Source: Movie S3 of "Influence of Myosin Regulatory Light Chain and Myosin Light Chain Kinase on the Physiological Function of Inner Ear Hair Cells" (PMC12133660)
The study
The authors apply inhibitors of non-muscle myosin II or of myosin light chain kinase (MLCK) to hair cells of the bullfrog saccule, an inner-ear organ, and measure hair-bundle mechanics and transduction. The hair bundle is the cluster of actin-filled stereocilia on top of each hair cell; in this preparation bundles can move without any stimulus.

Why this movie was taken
It is the last of three high-speed recordings (before treatment; 60 min after 4 µM ML7, an MLCK inhibitor; 60 min after ML7 was washed out). The opening label reads "60 min after washout". The saccule is dissected, its otolithic membrane removed, and mounted in a two-compartment chamber under an upright microscope with a 60X water-immersion objective. No fluorescent marker is described; this is a single greyscale view. Stated scan rate 1000 frames per second and duration 8 s; whether the file plays in real time is unclear, and many frames are repeats. No clock or scale bar.

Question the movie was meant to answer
What unprompted movement, if any, does the hair bundle show 60 min after the inhibitor is removed?

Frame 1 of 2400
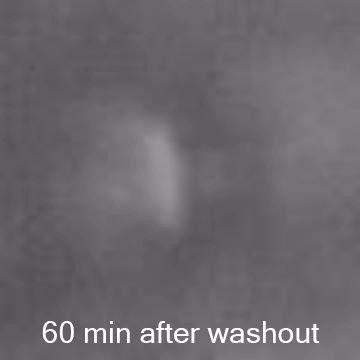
A single hair cell of the bullfrog saccule stands with its bundle intact 60 min after ML7 was removed, free of the otolithic membrane that would normally load it. Unstained and seen from above, the tallest stereocilia give the bright, slightly curved band. A faint grey spot close to its convex side is probably the bulb of the kinocilium, which looks the same in other top-down views of this organ (PMC3313926). The bulb sits at the tall edge, so the broader pale patch on the opposite side is probably the shorter rows or the apical surface out of focus.

From other work, each stereocilium is a stiff actin rod that pivots at its base, and tip links pull on transduction channels when the bundle leans toward its tall edge. Calcium entering through those channels promotes reclosure and eases tip-link tension, while myosin motors, probably myosin 1c, restore it. Channel gating makes the bundle's position bistable, and the motor feedback can then drive it back and forth without a stimulus (PMC4634766).

MLCK phosphorylates the regulatory light chain of non-muscle myosin II, which could set tension in the actin network anchoring the bundle. If ML7 acted reversibly through that pathway, spontaneous motion might return after washout, though ML7 can also hit other kinases.

The bundle's compact, continuous outline argues against gross splaying, but one frame cannot show whether it is oscillating or still, or whether its tip links and channels work.

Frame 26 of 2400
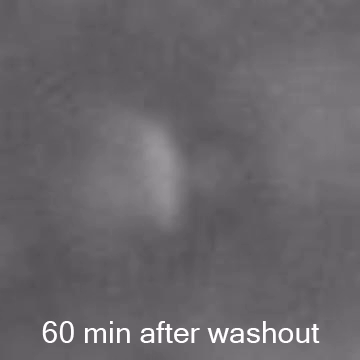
The bundle stays leaning to its outer side, toward the kinocilium, for most of this short stretch and begins to ease inward only at the very end. The band of stereocilia keeps its curve and stays compact, with jitter of well under a tenth of its width and no completed stroke.

If outward is toward the tall edge, many transduction channels are probably open here, and calcium entry would be slackening the tip links toward the point where the channels close together. A passive bundle at rest would look similar over so short a time.

This does not show that the bundle is quiescent. If the 2400 frames span the stated 8 s, the interval is only about 80 ms. In other work, frog saccular bundles freed of the membrane mostly oscillate at 10 to 80 Hz with amplitudes of 20 to 100 nm (PMC3313926), and lower calcium around the bundle slows them (PMC3591416). A slow oscillator could spend this whole interval on one side of its cycle.

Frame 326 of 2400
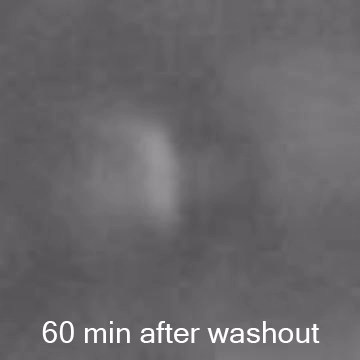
The bundle is oscillating without a stimulus: it swings between an inner and an outer position through two full cycles in this stretch. It leans inward at the start (near frame 30), moves outward around frame 95, back inward around frame 165, outward again near frame 235, and inward once more near frame 300. Each shift carries the whole curved band by about a tenth of its width, roughly four times the frame-to-frame jitter, and the bundle dwells on each side before leaving it. If the file spans 8 s, one cycle lasts about 0.45 s.

Dwells joined by shifts are what channel gating coupled to motor-driven adaptation should give. On the outer side, open channels admit calcium, tip-link tension falls and the channels close together, pulling the bundle back; on the inner side, adaptation motors rebuild tension until the channels reopen. In other work, breaking the tip links throws a frog bundle toward its tall edge and stops the oscillation (PMC7720144), so continued cycling with no lasting lean suggests that enough tip links and channels are working.

The kinocilium's presumed bulb shifts with the band while distant tissue does not, so vibration of the whole preparation is unlikely. Whether ML7 had altered this motion cannot be read from this recording.

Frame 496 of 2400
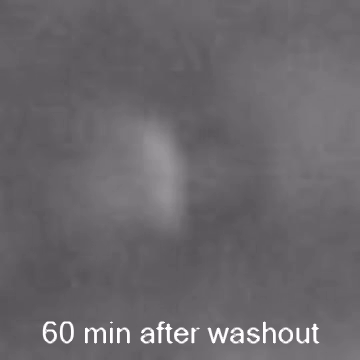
The bundle completes another cycle of spontaneous movement. It dwells inward until about frame 350, jumps outward, stays there until about frame 405, slips back inward by about frame 420, dwells there, and jumps outward again near frame 465, where it remains. Each full shift is about a tenth of the band's width, and the stereocilia keep their curve throughout, as expected of a cohesive bundle pivoting as a unit.

The outward jumps are quick: most of the distance is covered within four to eight frames, or about 13 to 27 ms if the file spans 8 s. The bundle then creeps further the same way. That fits channels opening together, which briefly makes intermediate positions unstable, followed by slower slipping of the adaptation motors, which relaxes tip-link tension and lets the bundle drift on toward its tall edge.

Outward is toward the presumed kinociliary bulb, so more channels should be open there. Active strokes of this kind require tip links and gating channels, which are therefore probably working here after washout. The rhythm, a cycle of roughly 0.4 s, is slow for a frog saccular bundle. Recovery from ML7 cannot be judged without the other recordings.

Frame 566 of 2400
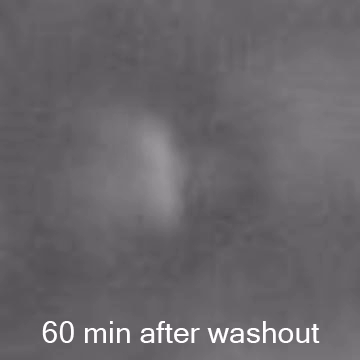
The bundle sits at its outer position until about frame 545, then makes an inward stroke toward the pale patch and stays there. The shift is about a tenth of the band's width, and much of it happens within about four frames, 13 ms if the file spans 8 s. The rest follows as a slower inward creep.

In other work, open channels admit calcium during the outward phase, adaptation motors slip and tip-link tension falls until the channels close together, snapping the bundle back; the motors then climb to restore tension. A dwell ending in a fast stroke and a slower creep the same way fits that cycle: the quick part would be channels closing, and the creep would be motors pulling the bundle further toward its short edge.

The outer dwell lasts about 80 frames in all, some 0.27 s, with no briefer cycle hidden inside it. The presumed kinociliary bulb moves with the band and distant tissue does not, which favours bundle over tissue motion.

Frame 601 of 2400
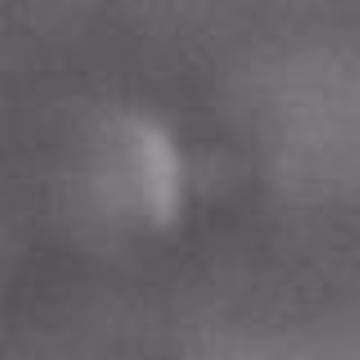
The bundle makes no stroke here: it stays on its inner side throughout, creeping slightly further inward as the interval goes on. The band looks a little sharper at the end without a matching displacement, so this is more likely an image-quality change than stereocilia bending or splaying.

This is the inner dwell that has followed each earlier inward stroke, rather than rest. With the channels mostly closed, adaptation motors are probably climbing the stereocilia and tightening the tip links, which would pull the bundle further toward its short edge while bringing the channels closer to reopening.

If the file spans 8 s, the interval lasts about 120 ms, shorter than the inner dwells of roughly 0.2 s already seen, so the missing return stroke is expected. By itself this stretch would look like a passive bundle; it is the cycles before it that make it part of an oscillation.

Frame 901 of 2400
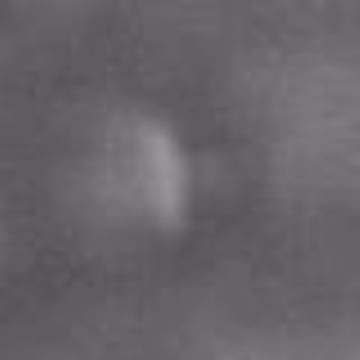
The bundle ends its inner dwell and runs through two more cycles, so the earlier stillness was one phase of the rhythm. It moves outward around frame 635, inward near 695, outward near 760, inward near 830, and outward again near 895, each time by about a tenth of the band's width. Each stay lasts about 60 to 70 frames, or 0.2 s if the file spans 8 s.

The regular alternation fits adaptation motors rebuilding tip-link tension until channels reopen, then slipping until they close. The stereocilia move together along one axis, as expected of a bundle whose links hold it as a unit. The end of the band lying toward the lower side shifts somewhat more than the other in every stroke, perhaps because the bundle tilts or twists slightly as it pivots.

Outward strokes head toward the presumed kinociliary bulb, which moves with them, while distant tissue stays put. Recovery from ML7 still needs the earlier recordings.

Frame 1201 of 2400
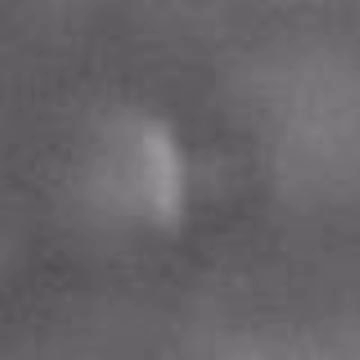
The bundle keeps alternating between the same two positions without drifting, which fits a sustained active rhythm better than slow settling after washout. It stays outward until about frame 970, inward until about 1040, outward until about 1135, inward again to about 1190, and is just starting back outward at the end. Both the outward stroke near 1043 and the inward one near 1135 cover most of their distance within about four frames, roughly 13 ms if the file spans 8 s.

Each excursion is about a tenth of the band's width and a twenty-fifth of its length. If the band is 4 to 6 µm long, that is roughly 150 to 250 nm, above the 20 to 100 nm usual for these bundles (PMC3313926), so the scale is uncertain. Thermal motion of a bundle of typical stiffness should be only a few nanometres, so heat alone cannot explain the strokes. Channel gating and adaptation, powered by myosin, probably supply the energy.

Fast strokes separated by long dwells are the mark of a relaxation oscillation, in which a slow process loads the bundle until it flips.

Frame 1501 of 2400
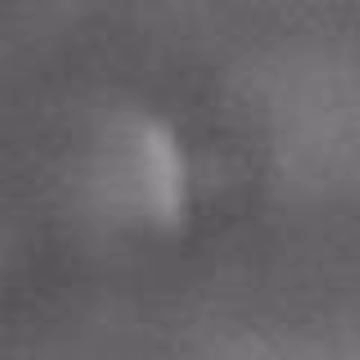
The bundle keeps switching between its inner and outer positions, with no drift and no loss of amplitude, so whatever drives it is still running past halfway. It shifts outward at the start, inward near frame 1268, outward near 1340, inward near 1412, and outward again near 1477, where it stays to the end. The shifts are about a tenth of the band's width, and the stereocilia stay together as one curved band.

The bundle spends most of its time near one of two positions and little time between them, as expected if channel gating makes the middle positions unstable. The dwells are long, 60 to 85 frames, or 0.2 to 0.28 s if the file spans 8 s, and none contains a hidden extra stroke. In other work this bistability, fed by myosin-driven adaptation, gives a relaxation oscillation (PMC4634766).

Distant tissue shows no matching shift. Ongoing motion suggests working tip links and adaptation motors after washout, but does not show that ML7 had stopped them.

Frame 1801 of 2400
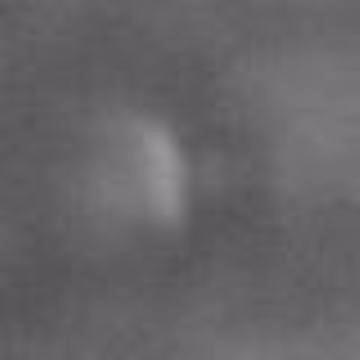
The bundle is still oscillating three quarters of the way through the recording, with no sign of running down. It leaves its outer position around frame 1550, returns outward near 1620, goes inward near 1695, and comes outward again near 1741, where it ends. Each shift is about a tenth of the band's width, and the band stays cohesive.

The inner dwells differ here, one of about 64 frames and the next of only about 44, and some passages are gradual where others are abrupt. The time the motors need to bring the channels to their flipping point therefore varies from cycle to cycle, as expected of a small noisy oscillator driven by a limited number of channels and motors. The bundle still favours two positions; intermediate ones are brief passages between them.

The two positions have not drifted, so the balance between tip-link tension and pivot stiffness is probably stable. If non-muscle myosin II tension in the apical actin network influences that balance, it is not visibly still changing on this timescale.

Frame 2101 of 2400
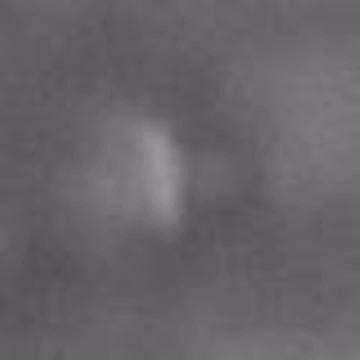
The bundle is still cycling late in the recording with the same reach and no lasting lean, so its active drive is sustained. It eases inward around frames 1815 to 1830, jumps outward near 1880, drifts inward around 1940 to 1955, jumps outward near 2017 and goes inward near 2083. Each shift is about a tenth of the band's width, while the curved band stays together.

The bundle spends close to equal time on the two sides. If outward means toward the tall edge, adaptation motors probably keep tip-link tension near the middle of the channels' gating range, where oscillation is favoured in other work. Both outward strokes here are abrupt while two of the inward ones are gradual, perhaps because channels close less synchronously than they open in some cycles.

In the animal, the otolithic membrane loads and couples bundles, and in other work loads as stiff as the natural one stop this motion (PMC3313926). Freed of it, the bundle can show the active force that may amplify small stimuli. This movie alone cannot credit the motion to ML7 removal.

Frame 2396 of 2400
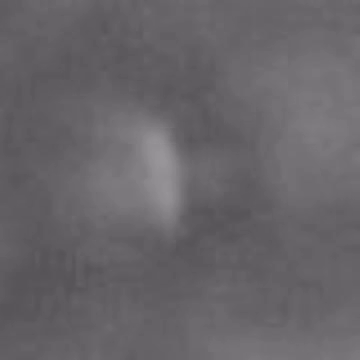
The bundle is still oscillating as the recording ends. It jumps outward near frame 2141, inward near 2220, outward near 2293, stays outward for its longest dwell of the movie, about 90 to 100 frames, and is on its way inward over the last dozen frames. The strokes keep their reach of about a tenth of the band's width, and the band remains cohesive.

The long last outer dwell means channels probably stayed open longer before calcium and motor slip closed them, but one dwell is too few to call a trend. Near-equal sharing of time between the two sides still holds over the recording as a whole.

Overall, the movie answers its question clearly: 60 min after washout the bundle moves spontaneously through about 17 cycles, with a period of about 137 frames that varies by only a tenth. If the file spans 8 s, that is about 2.2 Hz, slower than the 10 to 80 Hz usual for frog saccular bundles (PMC3313926). Channel gating coupled to myosin-driven adaptation explains it most simply. Whether MLCK inhibition had altered this motion, and whether washout restored it, requires the two companion recordings.

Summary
A hair bundle is a sensor that can also push. Stereocilia pivot on their bases, and tip links couple their lean to channel opening. In other work, gating makes the bundle's position bistable and myosin-driven adaptation turns this into a relaxation oscillation (PMC4634766). This bundle oscillated from start to end. It began outward, toward a faint spot that is probably the kinociliary bulb, and made about 17 cycles, dwelling on each side and moving about a tenth of the band's width between them. A cycle took about 137 frames, varying by a tenth: about 0.46 s, or 2.2 Hz, if the file spans 8 s. It spent 54% of the time outward. Strokes covered much of their distance in about four frames and then crept on the same way. The stereocilia stayed together and neither position drifted, so the balance between tip-link tension and pivot stiffness was probably stable. MLCK might tune that balance through non-muscle myosin II in the apical actin network, but this movie does not show it.

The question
The movie answers clearly: 60 min after washout, the bundle moves without a stimulus, steadily, along one axis. The shift is about four times the frame-to-frame jitter, and distant tissue does not move in step, so noise and whole-tissue vibration do not explain it. Since breaking tip links stops such oscillation (PMC7720144), tip links and channels probably work here. The reach is roughly 150 to 250 nm if the band is 4 to 6 µm long, but there is no scale bar. The rate is low against the usual 10 to 80 Hz (PMC3313926); low calcium around the bundle can slow it (PMC3591416), and the timing assumes the file covers the full 8 s.

The companion recordings suggest that ML7 changed the motion. Before treatment the bundle made about 20 brief outward visits, spending a quarter of its time outward. After ML7 it stayed outward 92% of the time, with only three inward excursions. After washout regular cycling is back, so recovery is substantial, but the pattern differs from before treatment. This is one recording per condition, apparently of the same bundle.

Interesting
First, ML7 may shift the bundle's bias without weakening its stroke. The distance between the two positions is similar in all three recordings, while the share of time outward goes from 25% to 92% to 54%. That could mean a changed resting tension or anchoring of the bundle, with channel gating left intact. Confidence is moderate that the balance changed, low on the cause. Measuring tip-link tension and channel open probability before, during and after ML7 would test it.

Second, washout may not restore the original rhythm. Outward visits lasted about 30 frames before treatment and 52 to 100 after washout, and cycles became more regular. Lingering inhibition, slow rephosphorylation of myosin light chain, or simple ageing of the preparation could each do this. Confidence in the difference is high for these two recordings, low on the cause. Time-matched untreated bundles recorded over the same two hours would separate them.

Third, one end of the band moved about a quarter more than the other in step with every stroke. The bundle might twist slightly, or its stereocilia might differ in pivot stiffness, though a focus or shape effect is possible. Confidence is low. Tracking both ends at several focal planes would decide.

